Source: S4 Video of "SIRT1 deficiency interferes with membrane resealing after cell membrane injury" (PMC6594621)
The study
The authors ask what SIRT1, an NAD+-dependent protein deacetylase, does in skeletal muscle, using muscle-specific knockout mice and cultured mouse C2C12 cells. In the cells, they injure the plasma membrane with a laser and film what follows.

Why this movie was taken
It is the high-power view of C2C12 myoblasts treated with 10 mM nicotinamide (NAM), a SIRT1 inhibitor, for 12 h; a matching movie shows PBS-treated control cells. Green is FM1-43, a membrane-impermeable fluorescent dye present in the medium, whose entry into the cell is used to follow membrane injury and resealing. The red cross with its small box marks the laser injury point. Single view, confocal microscope, 100x oil objective. Per the methods, a 1 x 1 µm area was irradiated at 405 nm five times (about 20 s in total); images were taken every 5 s for 20 s before injury, after each irradiation, and every 5 s for 4 min afterwards. No clock or scale bar is printed in the frames shown.

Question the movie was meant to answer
In a NAM-treated cell, what happens to the membrane, the vesicles and the dye signal around the injured site after laser injury?

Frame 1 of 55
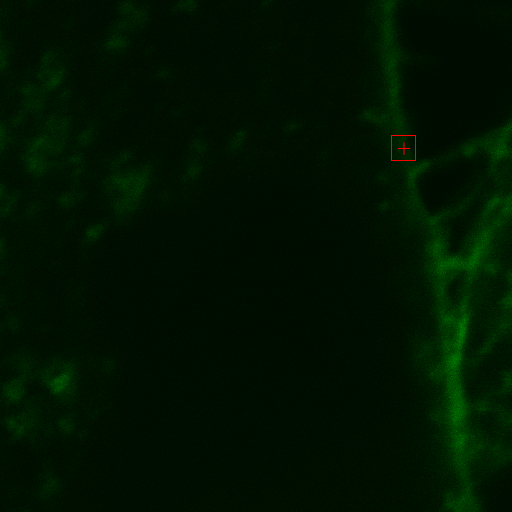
The intact plasma membrane of a C2C12 myoblast is holding FM1-43 out of the cell. The dye fluoresces weakly in water and strongly in lipid, so it outlines the cell's edge next to the injury mark, along with the thin, interlinked membranes beside it, probably processes of this cell or a neighbour. The cell interior, apparently the broad area on the mark's far side from those processes, stays dark apart from scattered puncta. These are probably endosomes that took in dye-labelled membrane before filming, and the large dark area without puncta may include the nucleus.

The laser will open a hole at the marked edge. In other cells, Ca2+ entering through such a wound drives vesicle fusion and exocytosis, recruits annexins and dysferlin, and remodels cortical actin, usually resealing the membrane within seconds to a minute or so. While the hole stays open, FM1-43 enters and lights up internal membranes, so continuing dye gain reports delayed repair. NAM inhibits SIRT1, but it also feeds NAD+ synthesis and inhibits PARPs and other sirtuins, so an effect would not by itself prove a SIRT1 role.

At this point the edge shows no local dye influx or vesicle build-up, consistent with the pre-injury baseline.

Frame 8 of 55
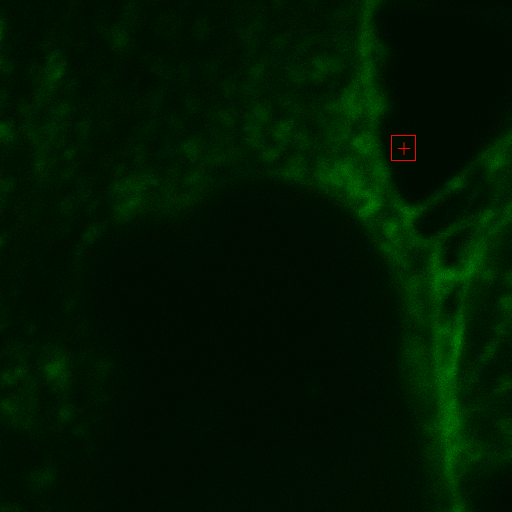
The laser has breached the myoblast's plasma membrane, and FM1-43 is now entering and staining internal membranes. The dye gain begins abruptly between frames 5 and 6 in the cytoplasm just inside the mark, then brightens and spreads inward through frame 8. Its mottled pattern suggests dye binding to pre-existing ER and vesicle membranes. Recruited repair vesicles could contribute, but brightening alone cannot show that. The dye stops at a smooth, rounded border, which strengthens the reading of the large dark area as the nucleus, whose membrane-poor interior offers little to stain.

With the same abrupt onset, the cell edge pulls inward by about one box width, and the root of the adjoining process slides about one and a half box widths along the edge, away from the mark. Most of this happens in one frame, so elastic recoil after the cortex or an adhesion gave way is probable, with Ca2+-triggered actomyosin contraction as another possible driver. A low, rounded bulge also stands out of the edge near the wound from frame 6, possibly a bleb. The mark now lies outside the cell, so later pulses may miss the membrane. Irradiation is probably still under way, so continued entry does not yet mean failed repair.

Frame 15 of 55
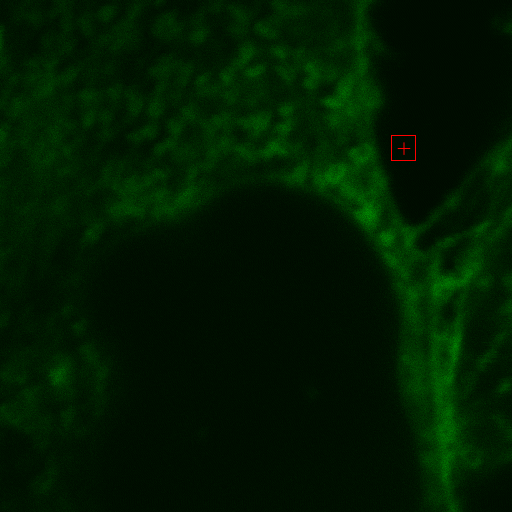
The wounded myoblast is still gaining FM1-43 signal, and staining now reaches well beyond the injured edge. From frame 8 to 15 the gain is gradual, without the earlier abrupt jump. Short, rounded or elongated bodies brighten across the cytoplasm beyond the nucleus's upper border, and staining strengthens along the nucleus's near flank. These are probably mitochondria, vesicles or ER pieces binding dye as it diffuses inward; the dye alone cannot identify them.

By the stated protocol, irradiation ended around frame 10, so the cell has had roughly 25 s of recovery. Cytoplasm near the wound has not dimmed as deeper regions brighten, so simple redistribution explains the gain poorly. Continued entry through an unsealed hole is likely, though slow binding of dye already inside could contribute.

One rounded body almost a box width across, with a dim centre from about frame 9, lies just inside the edge facing the mark. It could be a swollen organelle or an enlarged vesicle. It brightens close to where it first appears and stays separated from the membrane, so nothing shows it being delivered to the hole, and other patches also largely keep their places. The edge creeps inward another quarter of a box width, while the adjoining process's root slides nearly another full box width from the mark, so retraction is slowing but still substantial. The nuclear interior stays dark.

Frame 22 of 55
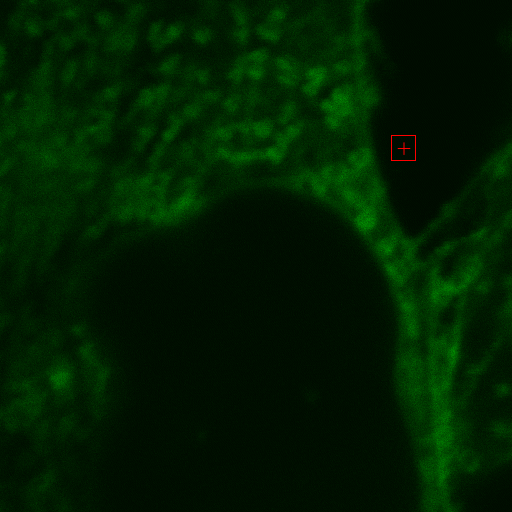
The myoblast keeps accumulating FM1-43, now faster in deep cytoplasm than beside the wound. From frame 15 to 22 the thin strip flush with the injured edge has almost levelled off, but cytoplasm about one box width inside it still gains roughly 15%, and cytoplasm farther from the wound gains about 40–50%. Bodies above the nucleus brighten, and some stand out as rounded clumps or a curved, linked chain. They are probably organelle membranes still binding dye; clumping or Ca2+-driven swelling is possible, but a small focus change could also sharpen them.

By the protocol, about a minute has passed since the last pulse, and the whole-field gain over this interval is still about three quarters of that in the previous one. In other myoblasts, a levelling of FM1-43 marks successful repair and an unabated rise marks failure (PMC7432481), so this cell has not shown resealing yet. Inward spread and slow binding of dye already inside could add to the deep gain.

A lobed cluster beside the wound becomes more distinct but does not advance to the edge, so no repair-vesicle patch is evident. The adjoining process's root slips about another half box width from the mark while the wounded edge holds nearly steady, suggesting slow local relaxation or retraction rather than whole-cell contraction.

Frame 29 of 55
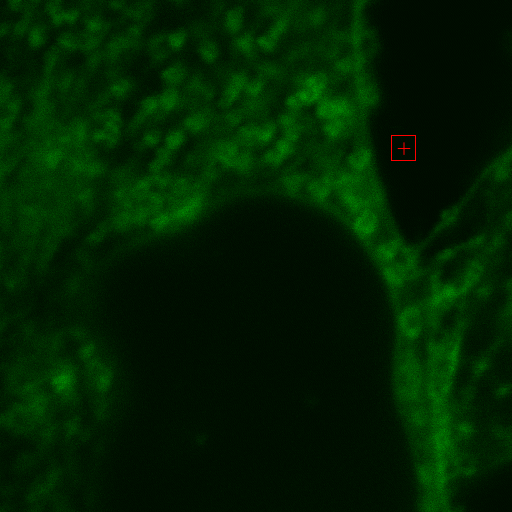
The myoblast's internal membranes are changing shape while they keep gaining dye. Through frames 23 to 29, the curved chain above the nucleus gradually breaks into short, rounded bodies, and neighbouring elongated bodies also look plumper. Along the nucleus's wound-side flank, ring-like profiles with dim centres become clear, the lower one by frame 27. They suggest dye-bound membrane around an unstained lumen, such as swollen vesicles, rounded mitochondria or dilated ER. Ca2+ overload or osmotic swelling through a slow-sealing wound probably contributes. However, the nucleus's visible borders also draw inward slightly, so a small focal shift or organelle drift could reveal some of these shapes.

About a minute and a half after the last pulse, the whole-field dye gain over this interval is still about nine tenths of that in the previous one. Cytoplasm one box width inside the wound gains as much as it did then, and the perinuclear patch gains strongly. That fits continued entry through an unsealed hole better than a resealed membrane, with slow binding of dye already inside as an alternative. The cluster beside the wound rearranges without moving to the edge, so a repair patch remains unseen. The wounded edge is nearly steady, and the nuclear interior stays dark.

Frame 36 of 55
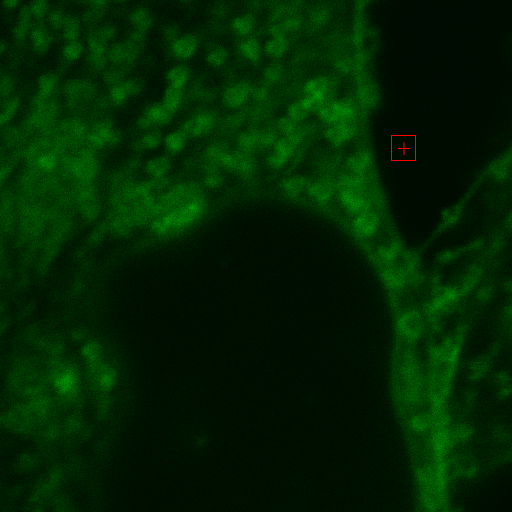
The myoblast's internal membranes continue to remodel while dye gain slows but does not stop. Between frames 29 and 36, the bodies deep above the nucleus become plumper and rounder with darker gaps between them, although some still touch in short chains. Mitochondrial rounding or vesicle and ER swelling from earlier Ca2+ and water entry is probable, but FM1-43 cannot tell these apart. The membranes farthest from the wound and a compact perinuclear patch that could be Golgi or stacked ER gain most, about a quarter to a third, and cytoplasm just inside the wound also still gains about 10%.

Some deep bodies drift about a quarter to half a box width toward the injured side and the nucleus while the wounded edge stays put. This suggests slow cytoplasmic flow or relaxation; it is not clear repair traffic, since the cluster beside the wound still forms no patch at the edge. The nucleus's visible borders draw in slightly again, so a focal shift remains possible. About two minutes after the last pulse, the whole-field gain per interval is a little over half of what it was just after irradiation. Entry is tapering gradually rather than ending, so a residual leak is likely, though late binding could contribute.

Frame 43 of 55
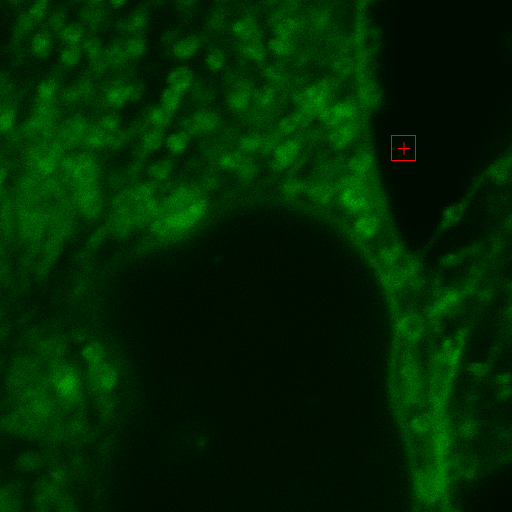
The myoblast's internal membranes are still rounding up and becoming hollow, and its FM1-43 signal is still climbing. Between frames 36 and 43, several bodies deep above the nucleus that had looked solid gain dimmer centres, including the one capping the short chain, so ring-like profiles are no longer confined to the wound-side flank. The rest of that chain stays linked. Dye-bound membrane around a swelling lumen is the likely reading, as in rounded mitochondria or dilated vesicles or ER after Ca2+ and water entry. The nucleus's visible borders go on drawing inward, more slowly than before, so a focal drift or mild nuclear shrinkage still cannot be excluded.

The cluster beside the wound loosens and looks less compact, and no patch forms at the edge, which holds its position. Roughly 2 min 45 s after the last pulse, the whole-field gain is still about half of that in the first interval after frame 8. It is now uneven: cytoplasm above the nucleus and along the wound-side flank has nearly levelled, whereas the perinuclear patch, the cytoplasm on the nucleus's far side and the band just inside the wound still brighten. This fits a persistent small leak, or slow transfer and binding of dye in membrane-rich regions; it does not show a resealed membrane.

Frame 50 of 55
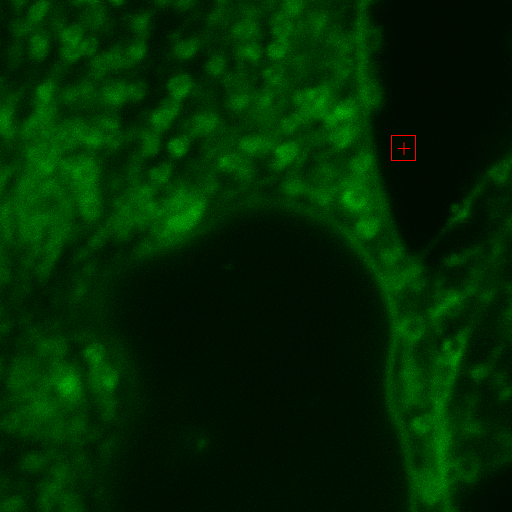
The myoblast's organelles are still constricting and rounding more than three minutes after the last pulse, and its FM1-43 signal keeps rising slowly. In the deep chain above the nucleus, the segments below the hollow capping body shorten into a plumper body, and between frames 45 and 46 a gap opens beneath the cap. A membrane bridge spans that gap again by frames 49–50, so this is a constriction or partial separation; it does not show completed fission. Mitochondria losing their membrane potential can shorten into hollow-looking spheroids without fission (PMC5762872), which would fit, as would ER vesiculation or swelling.

The nucleus's visible border draws in slightly along both the upper side and the wound-side flank. A faint intranuclear spot beneath the upper border shifts the same way while a lower spot stays put. Mild shrinkage or deformation would explain this, but so would a slow focus drift. The nuclear envelope also stands out more clearly along the wound-side flank, as expected if dye is reaching it through the connected ER.

The wounded edge holds, with no vesicle patch or renewed inward dye front. The perinuclear patch, the far cytoplasm and the band just inside the wound still gain dye while the nucleus's near flank is flat, so entry has slowed but sealing remains unproven.

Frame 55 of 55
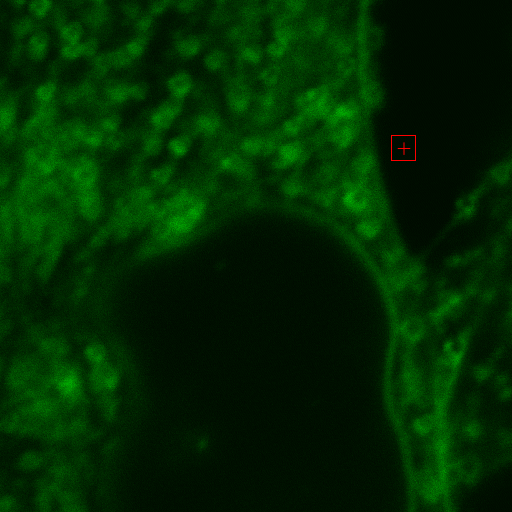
The myoblast ends the recording with its FM1-43 signal still creeping up and its internal membranes still vacuolating. About 3 min 45 s after the last pulse, more bodies in the deepest cytoplasm show dim centres, and the capping body, still joined to its neighbour by a constricted bridge, is a clearer ring. That neighbour lengthens instead, so the remodelling is not uniform rounding. Swollen mitochondria, ER or vesicles after Ca2+ and water entry remain the likely identities. A knot on the adjoining process also opens into ring-like profiles, though its connection to the injured cell is unclear.

The faint upper intranuclear spot now wanders sideways, independently of the slightly receding border, so it is a poor marker of nuclear deformation. The nuclear envelope is a continuous line on the wound side.

The injured edge holds, and no vesicle patch ever became evident there. The rate of dye gain is no longer falling: it remains a little under half of the rate between frames 8 and 15, and half of the total gain came after frame 22. This cell therefore shows no whole-cell plateau within the movie. A slow or incomplete reseal is the simplest reading, although late binding and redistribution could contribute. Attributing any repair defect to NAM requires the PBS control, and to SIRT1, more specific tests.

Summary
A myoblast's plasma membrane excludes FM1-43, and a breach lets the dye reach and stain internal membranes until the hole reseals. In this NAM-treated C2C12 cell, dye exclusion held for about the first 20 s (frames 1–5). Injury then opened the membrane: dye appeared abruptly inside the wound between frames 5 and 6, the edge pulled back by about one box width, and the root of an adjoining process slid away, probably by elastic recoil, lost adhesion or contraction. Staining spread around the nucleus, reaching deep regions by frame 15 (about 25 s after the last pulse, by the protocol). Gain then slowed but never stopped: half of the total came after frame 22, and at the end (3 min 45 s) the rate was still a little under half of that between frames 8 and 15. By frame 43 the nucleus's near flank had nearly levelled, while the band just inside the wound, the perinuclear patch and the far cytoplasm kept brightening. A ring-like body lay inside the wound from about frame 9, and from about 1.5 min organelles more widely rounded and hollowed, probably swelling after Ca2+ and water entry. The nuclear interior stayed dark apart from faint spots.

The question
In this NAM-treated cell, the membrane at the injured site retracts (frames 6–15) and then holds. Dye enters abruptly, spreads past the wound and keeps accumulating to the last frame. Vesicle-like bodies lie near the edge, but no cluster accumulates against it as a repair patch. In other myoblasts an FM1-43 plateau marks repair and an unabated rise marks failure (PMC7432481), so delayed or incomplete resealing is the simplest reading. In the matching PBS cell, large bodies lie directly beneath the mark by frames 6–15, and the signal just inside the edge peaks around frame 8 and then falls, whereas here the band one box width inside the wound rises by about 80% between frames 8 and 55. The PBS cell's deep cytoplasm also gains dye to the end, so deep gain alone does not prove a leak. In the low-power pair, the NAM cell fills with dye throughout and the PBS cell barely does. These are single cells; NAM has other targets, and the Sirt1-siRNA cell's near-edge signal later falls, so the movie alone cannot assign the effect to SIRT1.

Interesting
1. Organelles far from the wound become ring-like (frames 29–55). They may be mitochondria: in the Sirt1-siRNA movie, long tubules shorten and swell into similar rings, and mitochondria losing potential can round up without fission (PMC5762872). The PBS cell also develops plump, hollow bodies, so this looks like a response to injury and not specifically to NAM. I am fairly confident of the shape change but not of organelle identity. Test: mitochondrial, ER and lysosomal markers with a Ca2+ sensor, in Ca2+-free or osmotically balanced medium, with z-stacks to exclude focus shifts.

2. The nuclear rim emerges as a continuous line while the visible borders draw inward on the upper side, the flank and the far side, by about half to one box width between frames 15 and 55. Dye may be spreading through ER into the nuclear envelope, with mild nuclear shrinkage or a slow focus drift. Confidence is moderate for rim staining and low for shrinkage. Test: lamin and ER markers with three-dimensional imaging of nuclear volume.

3. Faint rounded bulges stand outside the edge near the wound from frame 6, one becoming ring-like by about frame 29, and a knot on the adjoining process opens into rings as the strand behind it thins. These could be blebbing or membrane shedding, and process beading; confidence is low. Test: a membrane-anchored fluorescent protein, annexin V, ESCRT-III reporters and an actin marker.

